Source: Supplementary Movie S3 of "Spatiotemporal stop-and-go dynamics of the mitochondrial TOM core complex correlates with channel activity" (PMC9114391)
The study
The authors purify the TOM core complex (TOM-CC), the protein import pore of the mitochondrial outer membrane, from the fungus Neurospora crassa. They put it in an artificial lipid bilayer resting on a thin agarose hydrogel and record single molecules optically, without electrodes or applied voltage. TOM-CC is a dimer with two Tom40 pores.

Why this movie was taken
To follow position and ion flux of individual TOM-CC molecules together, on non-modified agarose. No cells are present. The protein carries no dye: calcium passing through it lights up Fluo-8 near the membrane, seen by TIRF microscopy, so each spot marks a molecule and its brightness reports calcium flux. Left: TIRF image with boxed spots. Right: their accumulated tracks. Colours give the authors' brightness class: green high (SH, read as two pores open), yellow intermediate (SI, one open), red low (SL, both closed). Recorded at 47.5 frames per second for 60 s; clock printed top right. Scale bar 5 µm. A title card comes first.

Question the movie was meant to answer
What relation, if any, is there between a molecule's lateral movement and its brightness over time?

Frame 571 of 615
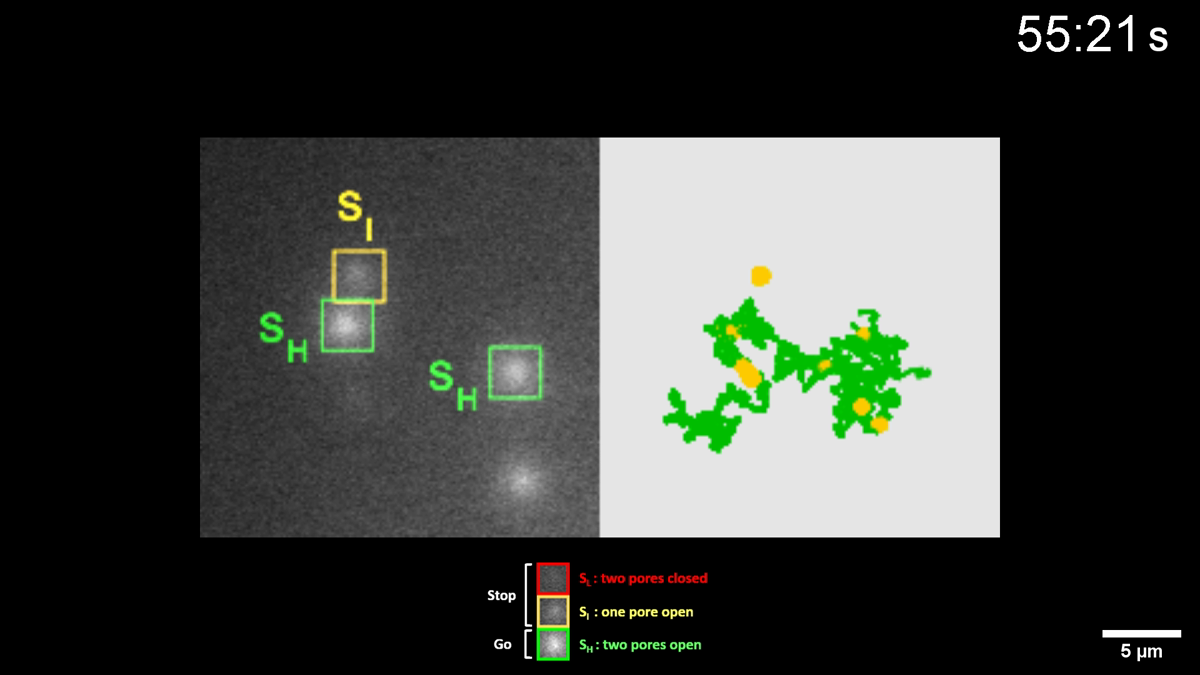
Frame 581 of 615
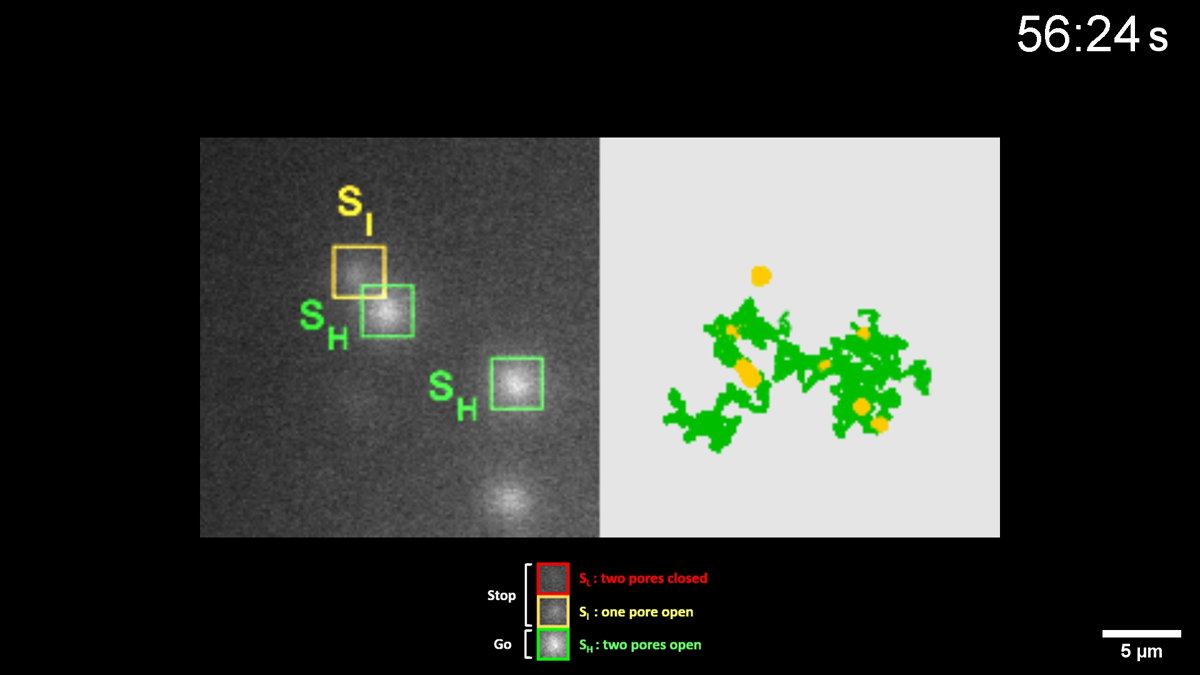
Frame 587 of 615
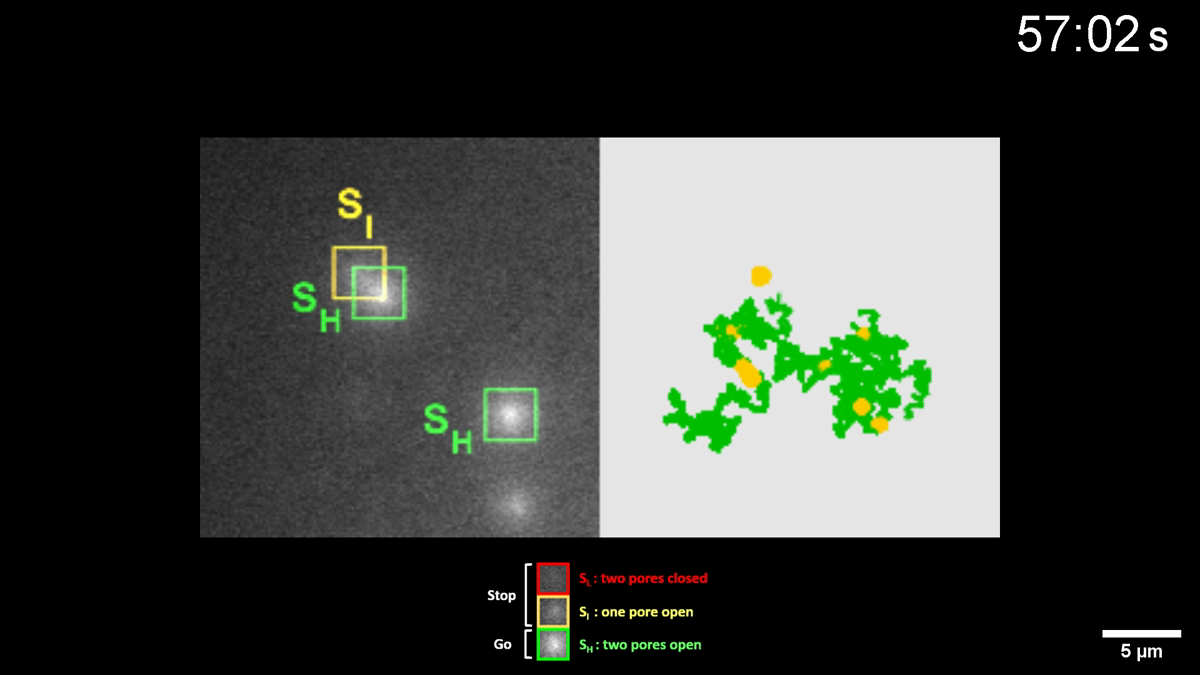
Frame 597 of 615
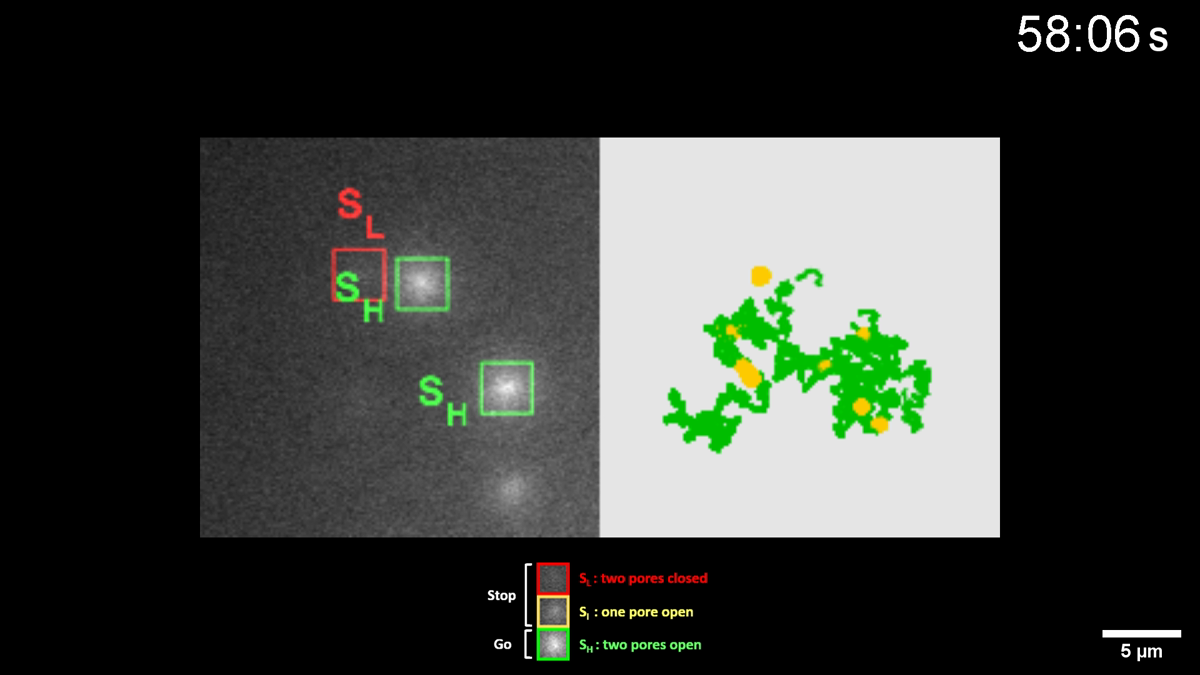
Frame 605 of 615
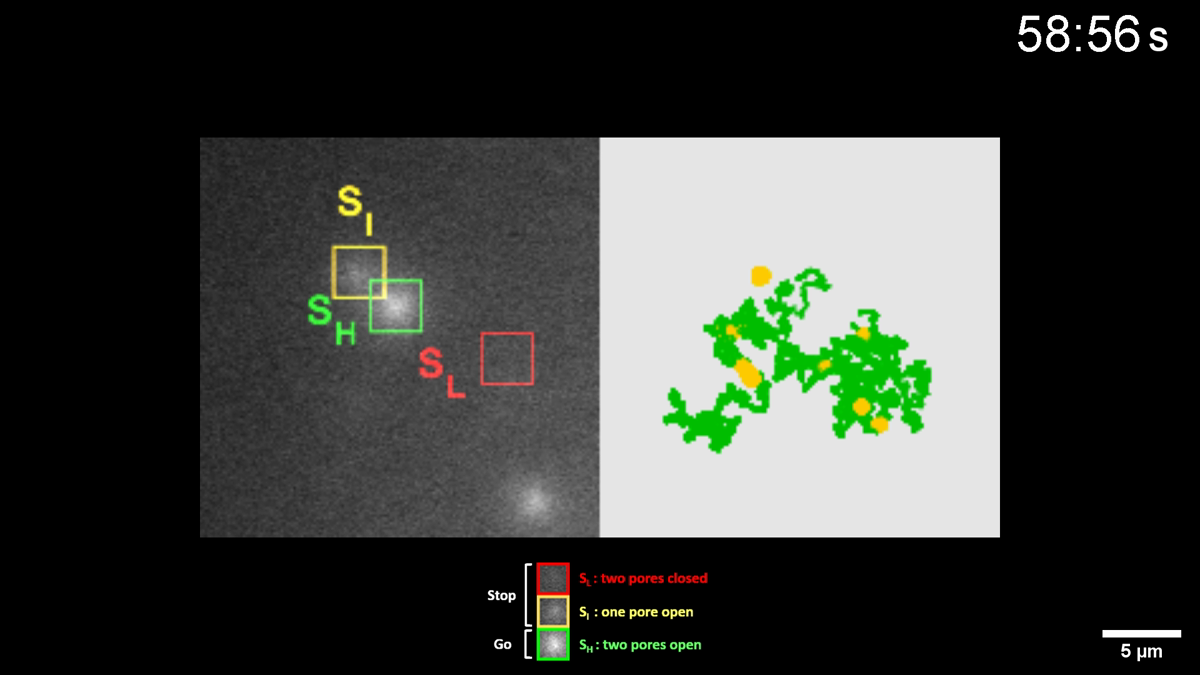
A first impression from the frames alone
Full opening precedes escape by about 1.5 s, with a relapse to SI between. Frames: the neighbour is SI at 53.7 s and SH at 53.9 s after a shift of about 0.8 µm. It stays within about 1 µm of its old site at full flux (562), falls back to SI at 55.0 to 55.2 s, is SH again by 55.4 s (571), and only then moves several micrometres (579-581). Inference: this is a rare hint about order. The second pore may open while the complex is still loosely tethered, or the tether may slip and rebind before final release. A short stay can also occur in free diffusion, and a second complex arriving beside it is not fully excluded.

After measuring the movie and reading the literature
Import pore brightens, is already moving, then pauses
In one release event, a long-held mitochondrial import pore is already displaced and moving in the first bright frame available, lingers within about a micrometre as random motion often would, pauses half-bright at a new place for under half a second, and then wanders off.

What could not be tested comes first. The order of pore opening and release needs many events at the raw 47.5 frames/s. The decoded movie gives one frame per 0.21 s, so a shorter lag is invisible here, and nothing in the movie tests cause.

The first reader proposed that a held TOM core complex opened its second pore about 1.5 s before escaping. The brightness sequence is real, in one event of one molecule. Until frame 555 the complex is still and half-bright, stepping 0.077 µm rms. At 557 it is fully bright and 0.83 µm away. It stays bright through 565 with steps of 0.44, 0.52, 0.73 and 0.34 µm, is half-bright in 567-569, bright at 571, then leaves. The half-bright pause is 0.84-0.93 µm from the old site, so it is not a return to the first anchor. The old site goes dark, which argues against a visitor beside a held complex.

Lingering close by is not unusual: 17% of the other molecule's free windows, 20% of those in S2 and 20-37% of simulated ones stay as near. All four steps of the stay differ from held behaviour (p = 0.0007) and are not distinguishable from free steps (p = 0.21). Against this, the estimated diffusion is low, 0.33 against 0.76 µm²/s, with an interval of 0.15-1.2.

Counting releases after at least two half-bright frames, 5 of 5 (three here, two in S2, three molecules) moved 0.55-0.87 µm by the first bright frame. After single-frame dips the picture is mixed: 4 of 5 moved only 0.12-0.34 µm and one moved 1.6 µm. A pooled test of all 12 transitions in this movie agrees with no lag (p = 0.72), but half start from the dark state, where position is poor. The method does detect a nearly bright, stationary molecule, in S2 at about 7-8 s, a case the authors discuss with a reviewer.

For this event, then, a 1.5 s opening-first interval is not supported. Opening and mobility together within 0.21 s, ordinary diffusion and a short pause elsewhere is the simplest account. That the pause is capture by the gel is an inference; a brief closure in flight is possible.

The paper already plots the event: Fig. 3d shows the release at about 53.8 s, the dip near 55 s and a trajectory that spreads at once. Fig. 5 and Fig. S3 were also viewed. Related papers, opened in passages, gave no such ordering. What is left as new is only a small null measurement.

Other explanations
A. The second pore opens while the complex is still loosely tethered for 1-1.5 s (about 8%). For: lower D, return to 0.33 µm from the old site at frame 563. Against: it roams to 1.2 µm with 0.34-0.73 µm steps, and the half-bright pause is elsewhere.
B. Tether slips and rebinds at the same site (about 2%). Against: the relapse lies 0.84-0.93 µm from the old site.
C. A second complex arrives beside, or swaps with, the held one (about 3%). Against: the old site is dark afterwards and no other tracked bright spot is near. A swap between decoded frames is not excluded.
About 7% is left for other or undecidable readings, mainly because of sampling.
D. Separate question, the relapse only: a brief partial closure in flight instead of capture. For: the other molecule shows single-frame dips, some with real movement during SL (4 steps, rms 0.66 µm). Against: the single step inside the dip is 0.19 µm, shorter than most free steps but longer than 99% of held ones. One step cannot decide; untested.
E. Drift, display or repeated frames: rejected. The upper spot's box stays at (159-160, 137-141) in frames 557-579 and decoded frames all differ.

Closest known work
PMC9114391 (source, opened): the same molecule and event are plotted in Fig. 3d. Left over: only the measurement of step size around release, which shows no lag at 0.21 s.
PMC12648644 (opened, passages only): simulations in which stabilised Tom22 narrows the Tom40 pore; it reproduces intensity and position plots from the source. No ordering measurement in the passages read.
PMC4337616 (opened, passages only): optical recording of moving TRPV1 channels; mobility falls on activation, opposite in sign, other channel.
Not opened: PMC5691105 (intermittent transient immobilisation of GPI-anchored proteins, from its abstract).

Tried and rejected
Second molecule at the old site (dark after release). Stage drift (upper spot fixed). Repeated frames (none). Right-hand track panel for finer timing: older tracks hide most of the path. Tom40 in S5 as comparator: D about 1.9 µm²/s, 3.6% of windows stay within 1.2 µm, too fast to be a fair match. Pooled 12 non-SH-to-SH transitions here gave first-frame rms 0.77 µm against 0.80 free (p = 0.72), but 6 of the 12 start from SL, where position is only the authors' box centre and the spot often moved, so this pooled test is weak evidence and is not relied on. S2 frame 291 rejected as an opening. The last literature search, on order of opening and release, was refused at the call limit.

